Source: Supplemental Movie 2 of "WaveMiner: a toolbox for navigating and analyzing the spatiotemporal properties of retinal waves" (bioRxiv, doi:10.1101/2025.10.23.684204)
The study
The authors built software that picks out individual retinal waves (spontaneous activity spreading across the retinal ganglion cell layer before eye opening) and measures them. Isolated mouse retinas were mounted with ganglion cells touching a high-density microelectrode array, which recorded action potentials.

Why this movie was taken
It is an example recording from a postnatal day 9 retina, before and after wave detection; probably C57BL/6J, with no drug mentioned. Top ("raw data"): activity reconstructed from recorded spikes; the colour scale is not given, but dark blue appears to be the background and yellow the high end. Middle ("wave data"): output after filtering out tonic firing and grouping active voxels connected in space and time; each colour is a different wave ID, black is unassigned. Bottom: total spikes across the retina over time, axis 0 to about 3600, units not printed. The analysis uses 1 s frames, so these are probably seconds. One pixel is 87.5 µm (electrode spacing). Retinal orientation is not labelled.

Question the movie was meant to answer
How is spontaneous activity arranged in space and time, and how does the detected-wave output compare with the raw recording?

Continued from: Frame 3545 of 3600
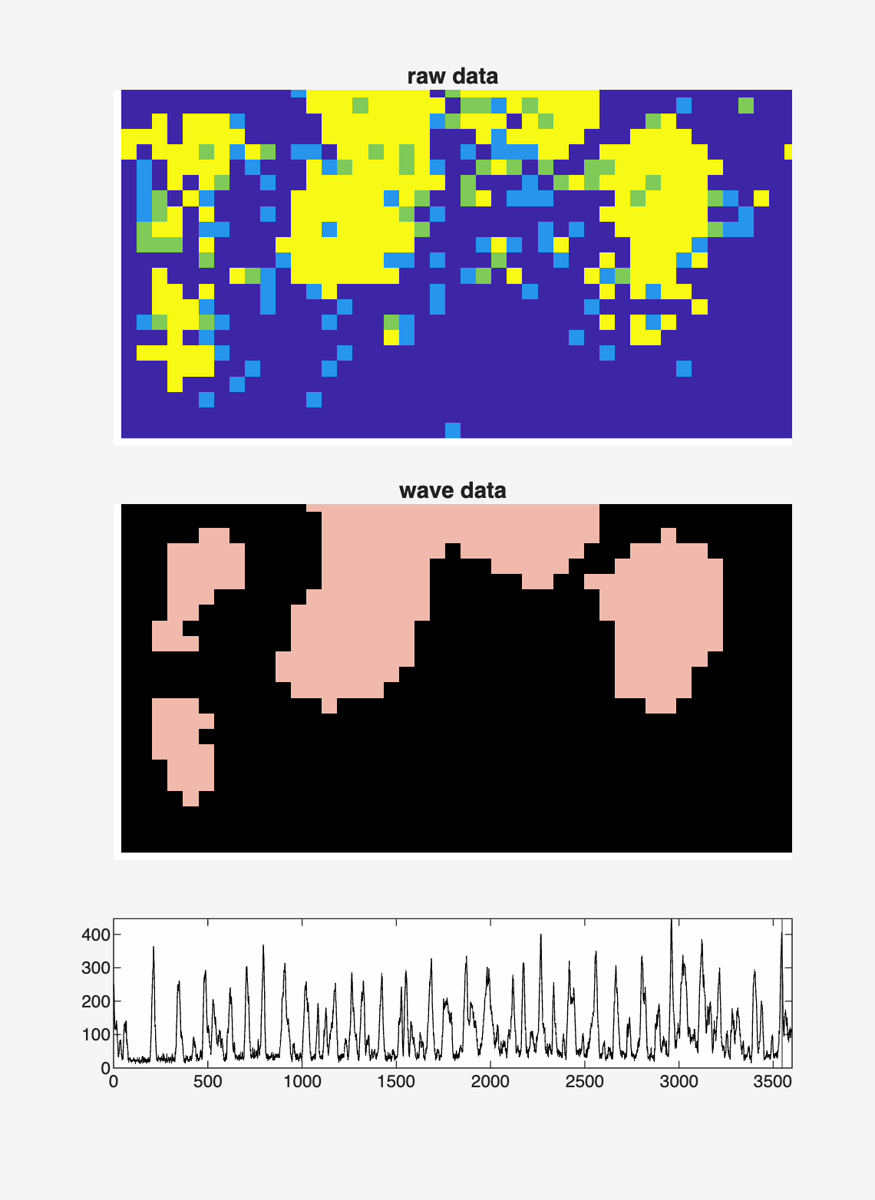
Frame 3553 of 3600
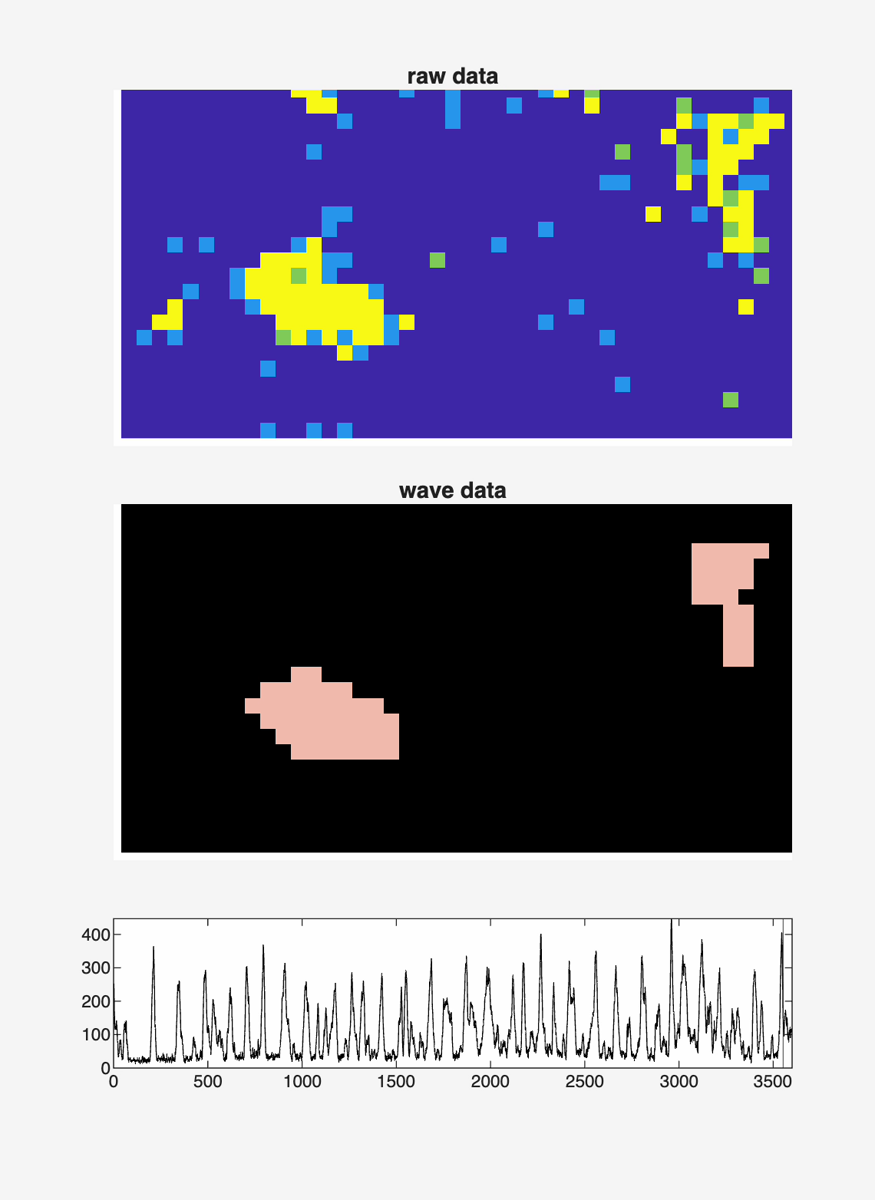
The wave is contracting into two separate, still-moving remnants as most of the ganglion cells that fired at the peak fall silent. The re-entrant limb has lost its base along the long edge and its middle, so only its leading end survives as a patch about 0.9 by 0.6 mm, its front roughly 0.3 mm deeper into the array. Excitation no longer depends on that edge: whatever launched the second pass, the patch now sustains itself by recruiting neighbours, while the cells behind it have probably entered afterhyperpolarization.

The far front has thinned to a ragged strip and moved about 0.3 mm to the outer rim of its petal, so it is probably running out of tissue rather than only recruiting weakly. The earlier near-limb remnants are down to a few sites, which the detector drops along with strong sites at the long edge.

The spike count has fallen steeply but stays above its quiet level. One ID still joins fronts about 1.6 mm apart because of their shared history, not present contact.

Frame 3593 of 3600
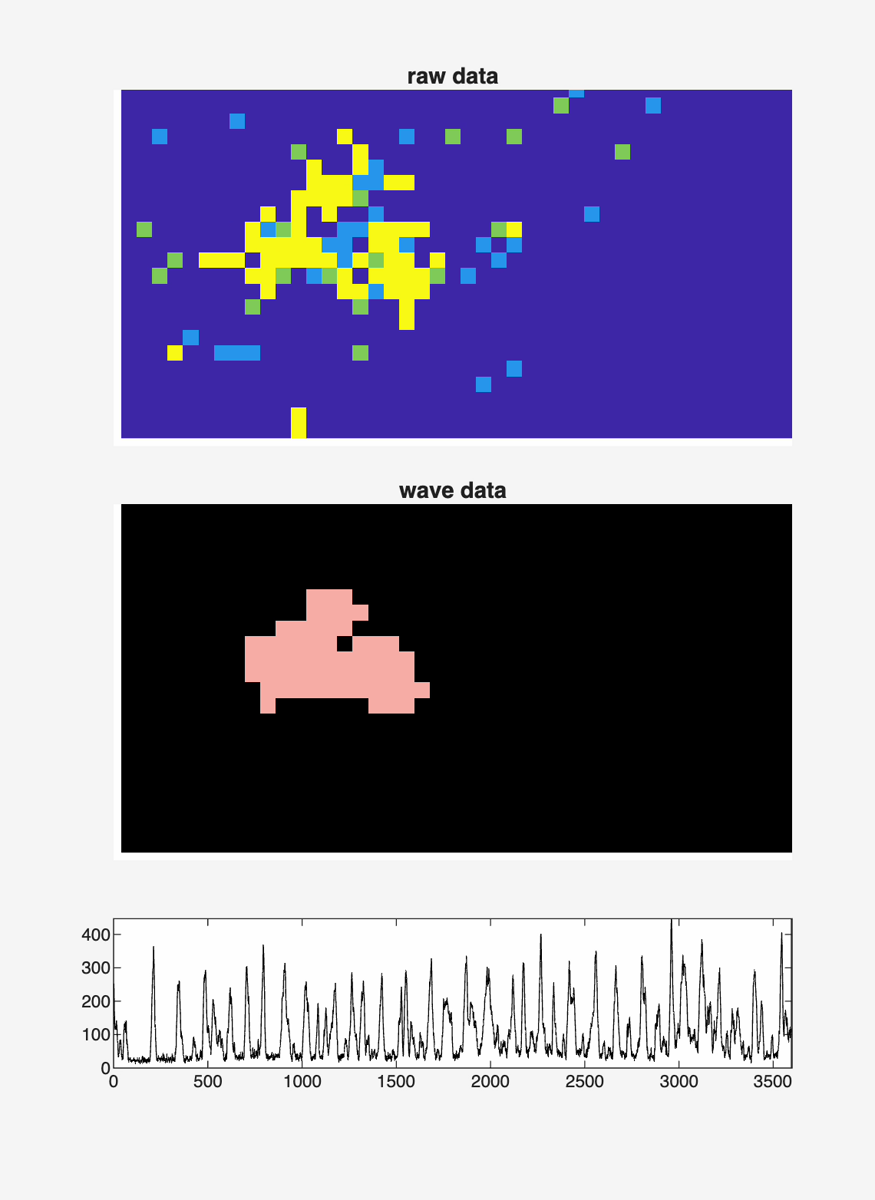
A new wave is recruiting ganglion cells mostly in retina that fired during the previous burst, on its first pass, its return about 48 s ago, or both, so those cells have regained excitability. It began as a sparse cluster near 3577 s, scattered across the area by 3583, filled in by 3589, then nearly stalled at roughly 1.2 by 1 mm. Its ragged outline and silent interior sites suggest neighbouring cells are only partly recovered.

The previous wave lasted well beyond its peak. The surviving patch grew as it reached the nearer long edge, then ran along the array at roughly 70–90 µm/s, passing from one petal toward the next through retina quiet at the peak's end. It shed a trailing remnant and met a separate group, perhaps the far front's descendant. One merged patch then shrank to a small cluster by about 3577 s and was gone by 3583, probably as excitable retina ran out.

The detector gives the new wave a slightly different shade, probably a new ID, although both coexisted near 3577 s. It separates them by lack of contact, even when the population count stays elevated.

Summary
Ganglion cells at P9 fire in recurrent waves: local groups recruit quiet neighbours, fall silent and later fire again. In other work, starburst acetylcholine, and increasingly bipolar-cell glutamate, drives this spread, while afterhyperpolarization limits re-invasion. Spikes alone cannot show those mechanisms here.

The recording opened with a wave about 1 mm wide already under way. From 473 to 497 s, two groups expanded at roughly 70–100 µm/s over silent wakes and probably merged. Their fronts faded at used tissue, the retina's rim or the array's edge, and the last piece ended near 511 s. Another wave began around 517 s and returned through its own starting area about 30 s later. Over the hour, dozens of bursts followed, from a small local wave at 953 s to several regions at once near 801 s, and quiet gaps became rarer. The burst peaking near 3545 s began on the array and re-entered its starting area within about 12 s. A surviving remnant travelled on until about 3577 s, while another wave recruited partly recovered retina through 3593 s.

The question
The movie answers this partly. Spontaneous activity is organized as recurrent, moving patches whose size, position and path vary. Frames 473–497 show spread and silent wakes, 953 a local wave, and 517–583 and 3537–3593 re-entry and partial recovery. The retina's shape also matters: waves go around a central silent spot, probably the optic nerve head, and are confined by what look like cuts between four petals.

The detector follows the main patches, fills weak interiors and removes scattered firing. It also drops sparse or edge activity (497, 3553), assigns nothing at frame 1, and joins separated fronts under one ID. Some of these are fragments of one expanding patch (801, 3545); others probably had separate origins (473–481). An ID therefore records connection in space and time, and can include repeat firing by the same retina. Without independently marked waves, its accuracy cannot be judged, and one retina cannot show what is typical of P9.

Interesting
1. Retina fired again within about 12 s in the starting area (3537–3545) and beyond the optic nerve head (3529–3541). This is shorter than the roughly 30 s absolute refractory period of a cholinergic wave model (PMC4256014). Refractoriness may be short or patchy, glutamate may contribute, or different cells may have fired. Confidence is moderate to high for regional re-entry and low for its cause. Spike sorting with calcium imaging, then blocking nicotinic or glutamate receptors separately, could test this.

2. Participation is uneven. A region between the optic nerve head and one petal joins a wave in about 13% of maps, up to 19% at its busiest site, against about 5% in the opposite petal. It could be more excitable, recover sooner or simply record better. Confidence is high for the difference in this recording and low for its cause. Remounting the retina rotated on the array would separate tissue from electrode effects.

3. One isolated site fired strongly in nearly every map for about 25 minutes, then faded to about a tenth of maps. It lies at a cut margin, so it may be a damaged cell running down, a change in firing mode, or drifting contact. Confidence is high for the decline and low for its cause. Continuous sorted spike trains and waveform stability would test this.

